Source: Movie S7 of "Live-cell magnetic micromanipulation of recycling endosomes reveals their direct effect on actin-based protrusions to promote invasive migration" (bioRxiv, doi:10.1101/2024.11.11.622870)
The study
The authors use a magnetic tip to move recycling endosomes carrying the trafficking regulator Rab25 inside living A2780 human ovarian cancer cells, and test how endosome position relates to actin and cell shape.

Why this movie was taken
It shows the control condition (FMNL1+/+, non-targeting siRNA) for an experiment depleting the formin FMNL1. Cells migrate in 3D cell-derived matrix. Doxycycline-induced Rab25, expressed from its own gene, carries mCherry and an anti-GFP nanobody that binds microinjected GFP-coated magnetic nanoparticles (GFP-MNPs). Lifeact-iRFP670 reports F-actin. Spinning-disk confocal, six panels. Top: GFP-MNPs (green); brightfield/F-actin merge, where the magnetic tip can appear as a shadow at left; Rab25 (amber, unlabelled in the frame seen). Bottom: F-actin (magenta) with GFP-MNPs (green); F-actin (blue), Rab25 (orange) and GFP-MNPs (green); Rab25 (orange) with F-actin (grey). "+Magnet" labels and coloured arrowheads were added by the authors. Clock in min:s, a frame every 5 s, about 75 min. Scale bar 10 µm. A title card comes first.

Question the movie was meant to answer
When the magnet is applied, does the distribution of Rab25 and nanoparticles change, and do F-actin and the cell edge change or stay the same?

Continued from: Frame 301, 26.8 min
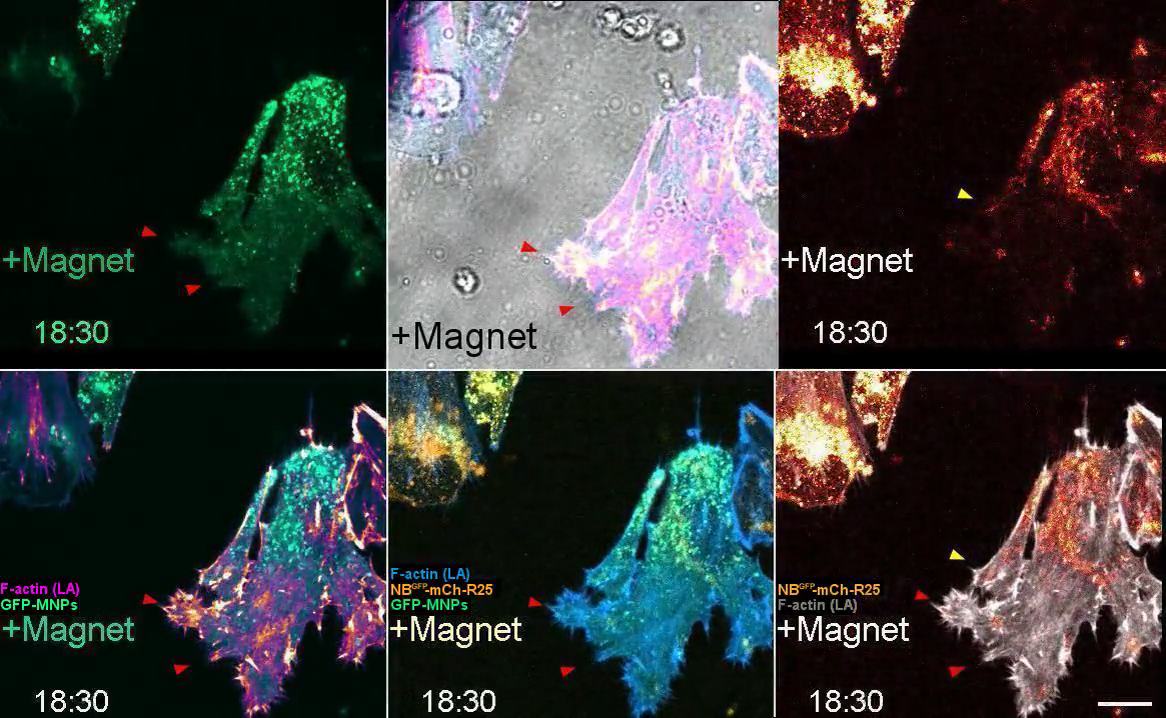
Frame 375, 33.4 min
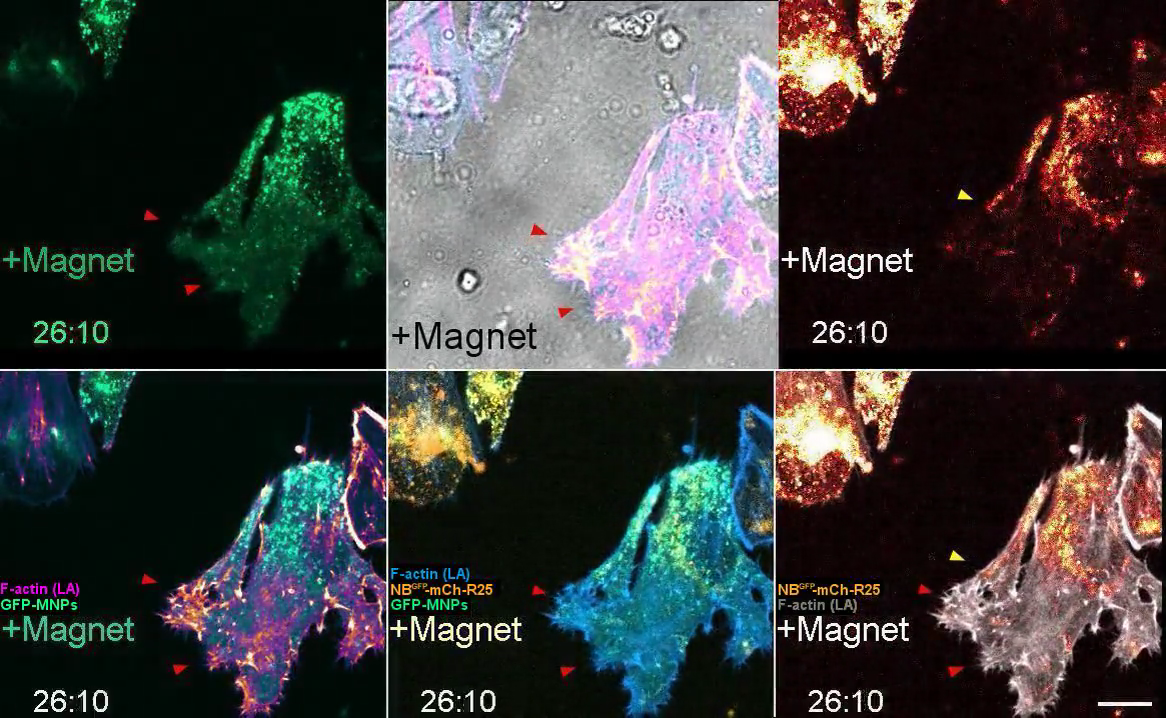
The cell keeps pulling in its rear while its front largely holds, so over these nearly eight minutes it shortens more than it advances. The rear cortex draws in by just over 2 µm relative to the matrix, close to its earlier pace, probably through actomyosin contraction and release of rear adhesions, and the fibre left behind still marks its former position. At the front, the margin beside the second arrowhead widens into a row of Lifeact-rich spikes and gains about 1 µm by 22:00, then gives back about half of it. The first marked lobe keeps rearranging its spikes with little further outgrowth. The tip's shadow leaves the neighbour by about 23:00 and stays away, so the small outgrowth happened while the pull was fading.

Rab25 becomes a denser crescent around the nuclear void and a more continuous streak down the flank strand to the authors' arrowhead, yet its share in the gap-facing half of the body is unchanged. The streak strengthens and weakens repeatedly, GFP-MNPs show the same void, and the neighbour's stress fibres fade, so shifting focus explains at least part of this. GFP-MNPs still do not gather at the front lobes. The flank strand's rear end stays apart from the cell body despite these focus changes, making real detachment likelier than before.

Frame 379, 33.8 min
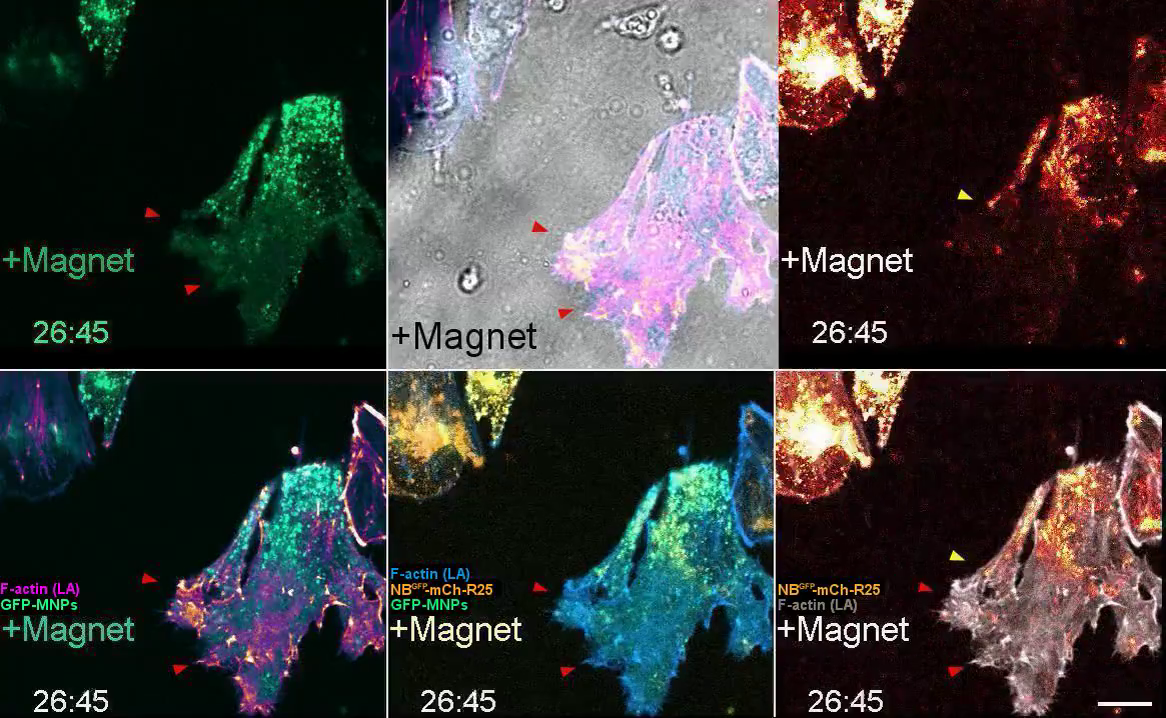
The magnetic tip is back near the cells, but Rab25 and the cell edge show no clear response within 35 s. Its shadow falls on the neighbour again by 26:25 and persists, so magnetic pull is probably returning after several minutes without it.

At 26:25 the Rab25-only view seems to show endosomes abandoning the rear of the cell body, but that image does not belong to this moment. Its cell has a flatter, shorter rear than F-actin and GFP-MNPs show at the same time, the neighbours' outlines are displaced too, and in the merged view of the same time Rab25 keeps its place. By 26:45 the two views agree again, so the endosomes did not shuttle. The few elongated Rab25 structures in the lamella fade, perhaps through transport or loss of focus.

The Lifeact-rich spikes at the front blur, dim and rearrange without sustained outgrowth, and the rear cortex moves by less than about a micrometre. A small focal shift probably accompanies the tip's return. If renewed pulling does change actin assembly, this interval is probably too short to reveal it.

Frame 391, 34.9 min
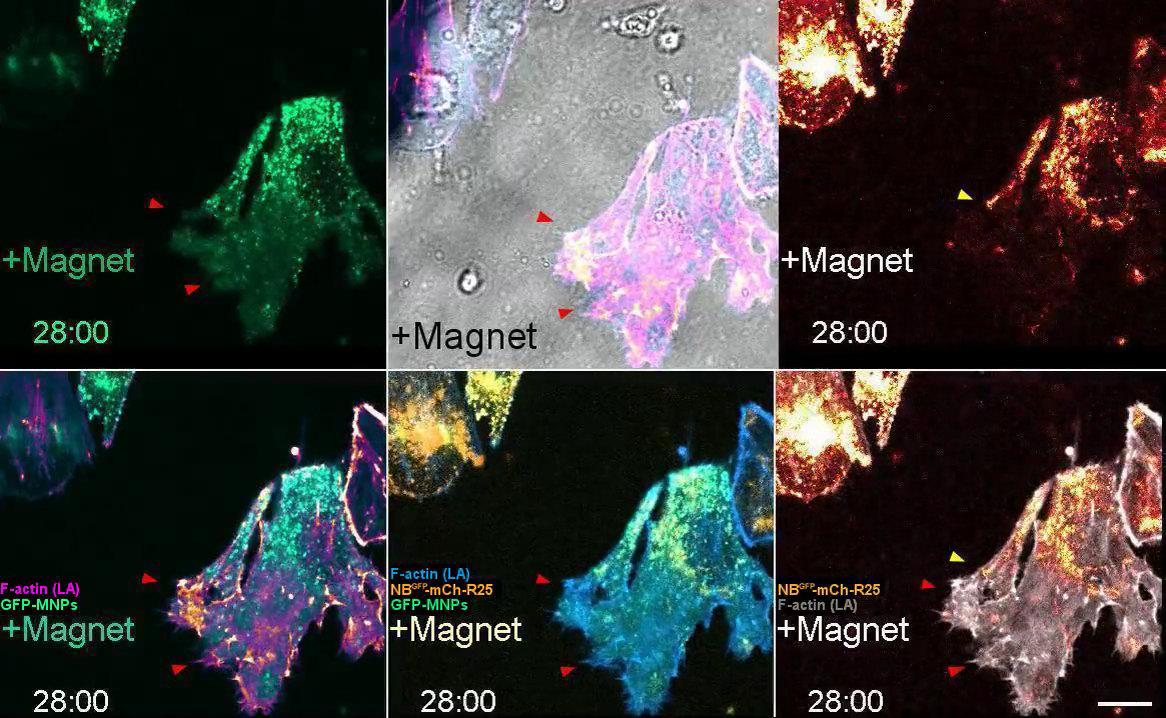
The cell largely holds position with the magnetic tip still beside it. The shadow stays on the neighbour, so renewed pulling has probably lasted at least a minute and a half without bringing a visible mass of endosomes to the front.

Rab25 becomes a clearer crescent around the nuclear void and a tighter streak along the flank strand to the authors' arrowhead. GFP-MNPs also fill that strand but keep nearly the same overall layout, with only scattered puncta in the front lobes. The neighbour's stress fibres fade slightly, so a small upward focal shift could explain much of the Rab25 change, though motor transport or magnetic pull along the strand could contribute.

At the front, Lifeact-rich spikes rearrange around both marked lobes without sustained outgrowth, and the rear cortex draws in by less than a micrometre. Actin therefore appears to keep turning over with little net advance, and no response beyond the pre-magnet behaviour can be identified.

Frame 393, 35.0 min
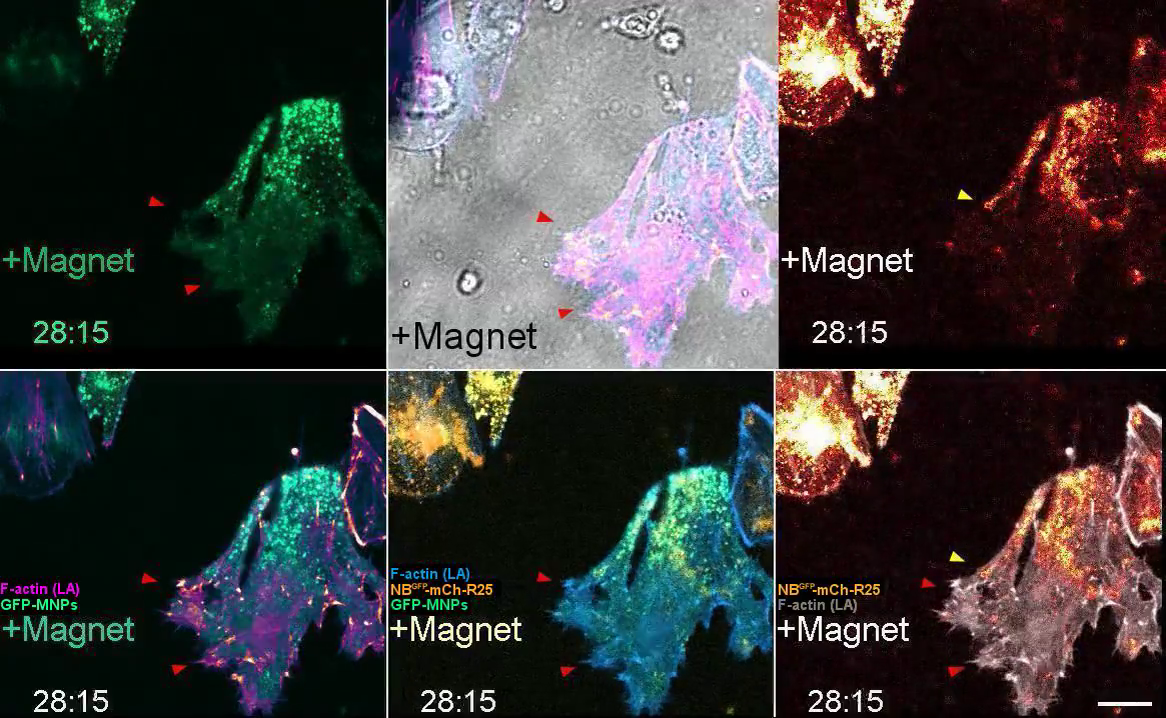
The cell keeps its shape over these 15 s. What changes is mostly which layer of its actin is in view. The Lifeact-rich bundles along the slit and around the small hole at the base of the flank strand fade, while the front lamella takes on a more even, finely textured F-actin signal. The adjoining cell's cortex also thins and dims in the same interval, so a small downward focal shift toward the basal network probably explains more of this than sudden filament disassembly, although bundles near the slit could also be relaxing.

Rab25's crescent and flank streak dim but keep their places, as expected if part of that pool lies above the new plane. GFP-MNPs stay in the cell body and strand, with no build-up at either marked lobe. The front spikes and rear cortex move by less than about a micrometre, so under the magnet label there is still no resolvable endosome delivery or protrusive response.

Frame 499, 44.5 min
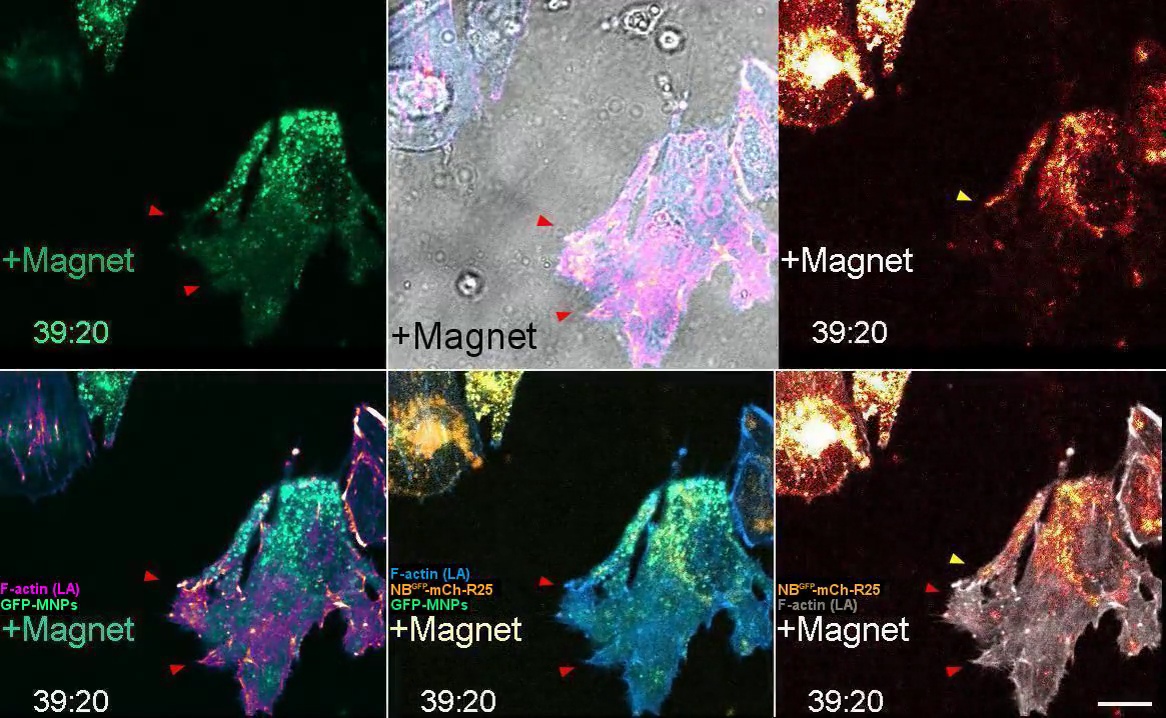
The cell keeps contracting from behind without matching advance in front, so it shortens further over these 11 minutes. The rear cortex draws in steadily by roughly 2 µm and leaves a longer fibre anchored at its old position, as expected if actomyosin tension releases rear adhesions. The first marked lobe holds or slips back by up to about 1 µm. Beside the second arrowhead, Lifeact-rich spikes merge into a more pointed lobe with little net outgrowth, probably local actin turnover. F-actin also becomes brighter along the flank strand's tip, perhaps bundles under tension.

The magnetic tip's shadow covers the neighbour around 32:00–33:40 but is gone by 35:45, so the pull is again uncertain. Rab25 forms a clearer crescent around the nuclear void and a continuous streak to the strand's tip, but similar patterns came and went earlier with focus. GFP-MNPs stay in the body and strand, packed against the retreating rear, so delivery to the lobes is still not shown.

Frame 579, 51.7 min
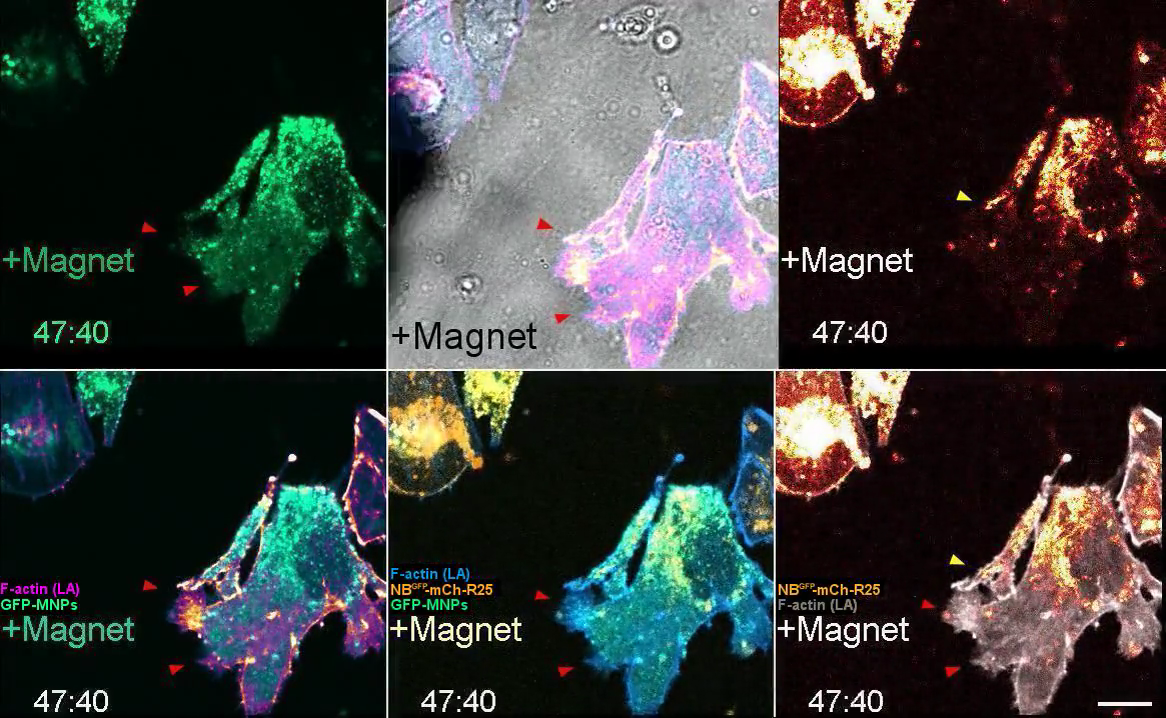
The cell's Rab25 pool shifts modestly toward the gap, while the first marked lobe shows a dense F-actin patch without pushing outward. Rab25's share in the gap-facing half of the body climbs from about 69% to 75%, most of it before the tip reaches the gap, and the GFP-MNPs shift slightly in the same direction. Motor transport, the rear closing in behind a nucleus that lies on the far side, or weak pulling could each contribute.

The Lifeact patch is weakly present at 43:40 and stands out abruptly at 43:55. In that same step GFP-MNPs brighten throughout this cell and a neighbour, cortices sharpen and particles appear in the lobe, so a focal change explains most of its sudden appearance; local polymerisation or a thick ruffle may underlie what is seen. The patch and the lobe's particles then hold roughly steady rather than building up. Beside the second arrowhead the sharp spikes soften into a broader edge with no clear gain. The rear cortex draws in by only about 1.3 µm, so contraction has slowed.

The tip's shadow returns to the neighbour by about 42:40, fades by about 46:30, and reaches into the gap by 47:40. Most Rab25 and particles remain in the body and strand.

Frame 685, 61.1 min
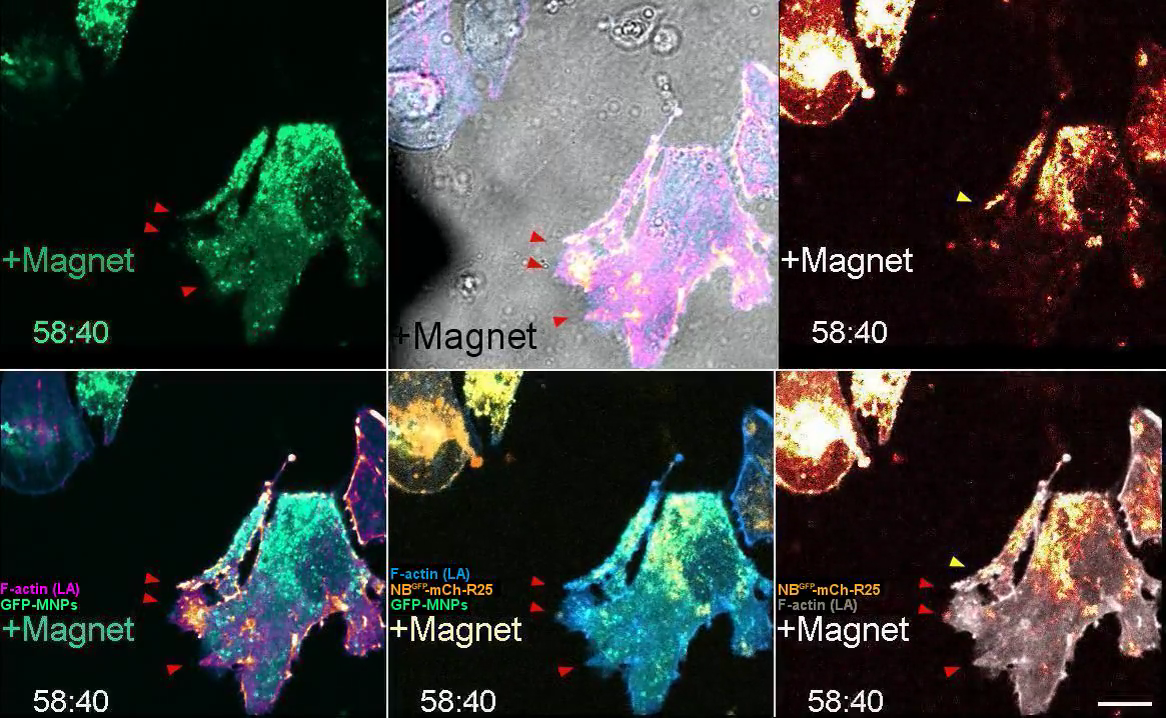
The cell still does not answer the pull with clear outgrowth, although the magnetic tip is now better placed. Its shadow leaves the neighbour by about 49:00 and then faces the front lobes from across the gap, widening slowly by about 3–4 µm toward them by the end of the interval, so the force is probably stronger and better aimed than before.

The first marked lobe keeps its dense Lifeact patch, but its edge stays within about a micrometre. The patch's persistence at a fairly stable focus suggests continuing assembly or a thick ruffle. Spikes beside the lower arrowhead sharpen without clear net gain. The rear cortex draws in by about 1 µm, consistent with slow contraction continuing.

Rab25 stays dense beside the slit and streaked along the flank strand, but its share in the gap-facing half holds at about 75% and the strand holds no larger fraction than before. The closer tip therefore has not shifted the pool further in these eleven minutes. Some GFP-MNP puncta lie in the marked lobe and lamella, yet the lobe pointing away from the tip brightens at least as much, which argues against directed delivery. Most GFP-MNPs remain in the body and strand.

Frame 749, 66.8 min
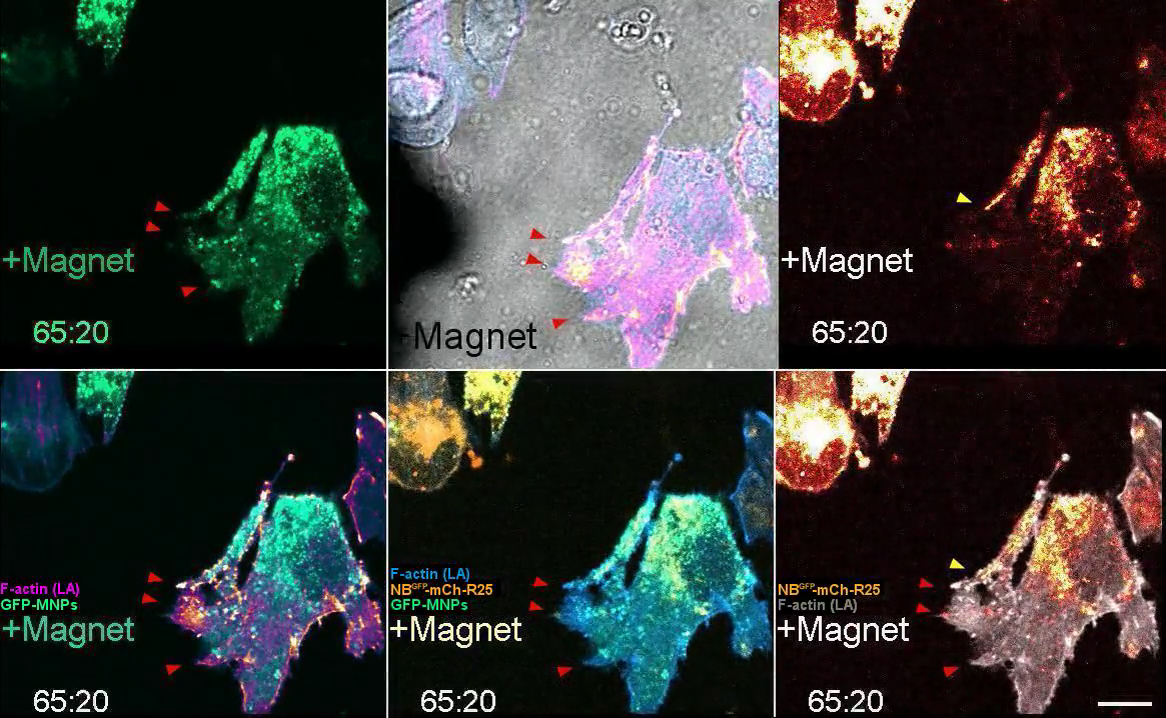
The cell keeps its shape and its Rab25 layout even with the magnetic tip at its closest to the front lobes. The tip's shadow jumps further towards the lobes between about 62:50 and 63:40, reaching roughly 5 µm beyond its earlier position, then eases back. Even so, both lobe edges stay within about a micrometre and the rear cortex draws in by less than that, so contraction has also nearly stalled.

Rab25 forms a nearly continuous streak down the flank strand to its tip and stays dense beside the slit, but the fraction of Rab25 in the strand and in the gap-facing half of the body does not increase. The layout thus looks already settled before the tip's closest approach, and motor transport, confinement or earlier pulling could each hold it. GFP-MNPs keep their overall layout, with scattered puncta in the lobes, where Rab25 remains sparse.

Lifeact's patch in the first lobe persists while clumps deeper in the lamella fade, and F-actin brightens along the concave edge opposite the gap, perhaps a tensioned bundle. The neighbours' cortices dim, so a lower plane may contribute. The strongest apparent pull brought neither further endosome shift nor measurable outgrowth, so any pull has not been sufficient, so far, to drive protrusion.

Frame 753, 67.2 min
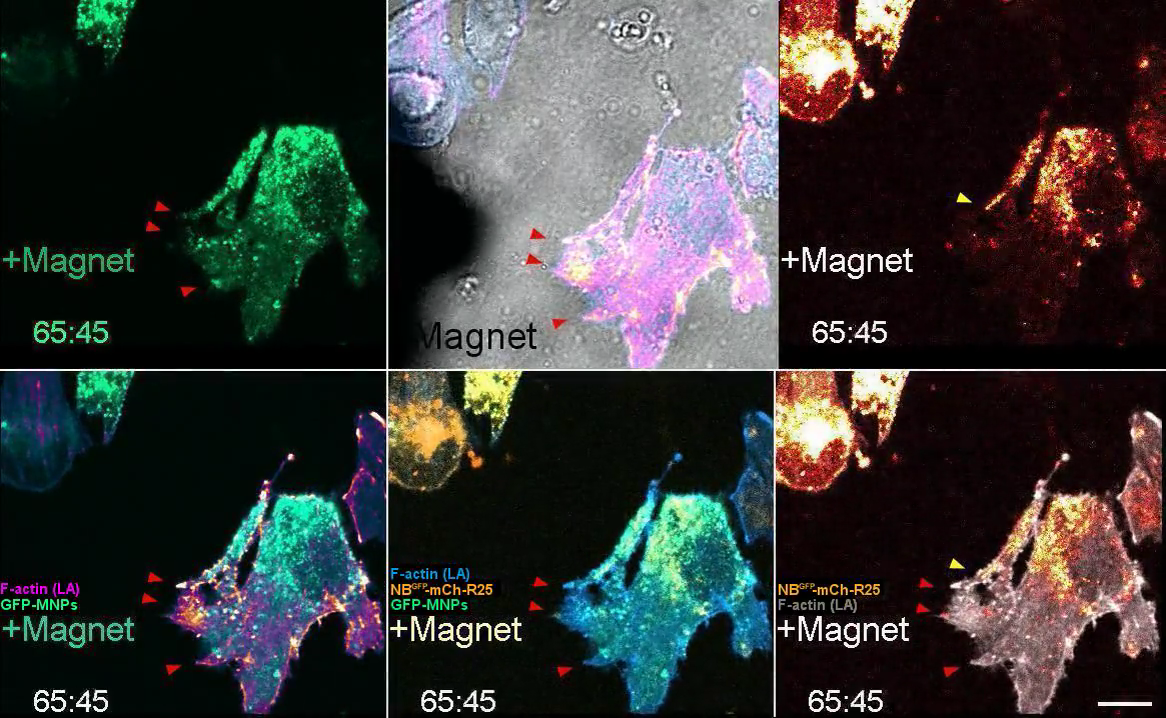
The cell keeps its shape and endosome layout while the magnetic tip is briefly repositioned, an unplanned, very short release test. The tip's shadow is absent at 65:35 and back by 65:45, reaching a few micrometres further toward the lobes than before, so the pull probably dropped and then returned somewhat stronger.

Through that gap the Rab25 streak in the flank strand and the dense pool beside the slit stay in place, and GFP-MNPs keep their overall layout. Continuous magnetic force is therefore not needed to hold this bias for several seconds. Motors, tethering or crowding in the narrow strand could retain the endosomes, but particle-laden endosomes in viscous cytoplasm may also relax too slowly to show a magnetic contribution here.

Lifeact's patch in the first lobe persists, and the lobe edges and rear cortex show no resolvable movement. These 25 s are too short to test whether the closer tip changes actin assembly.

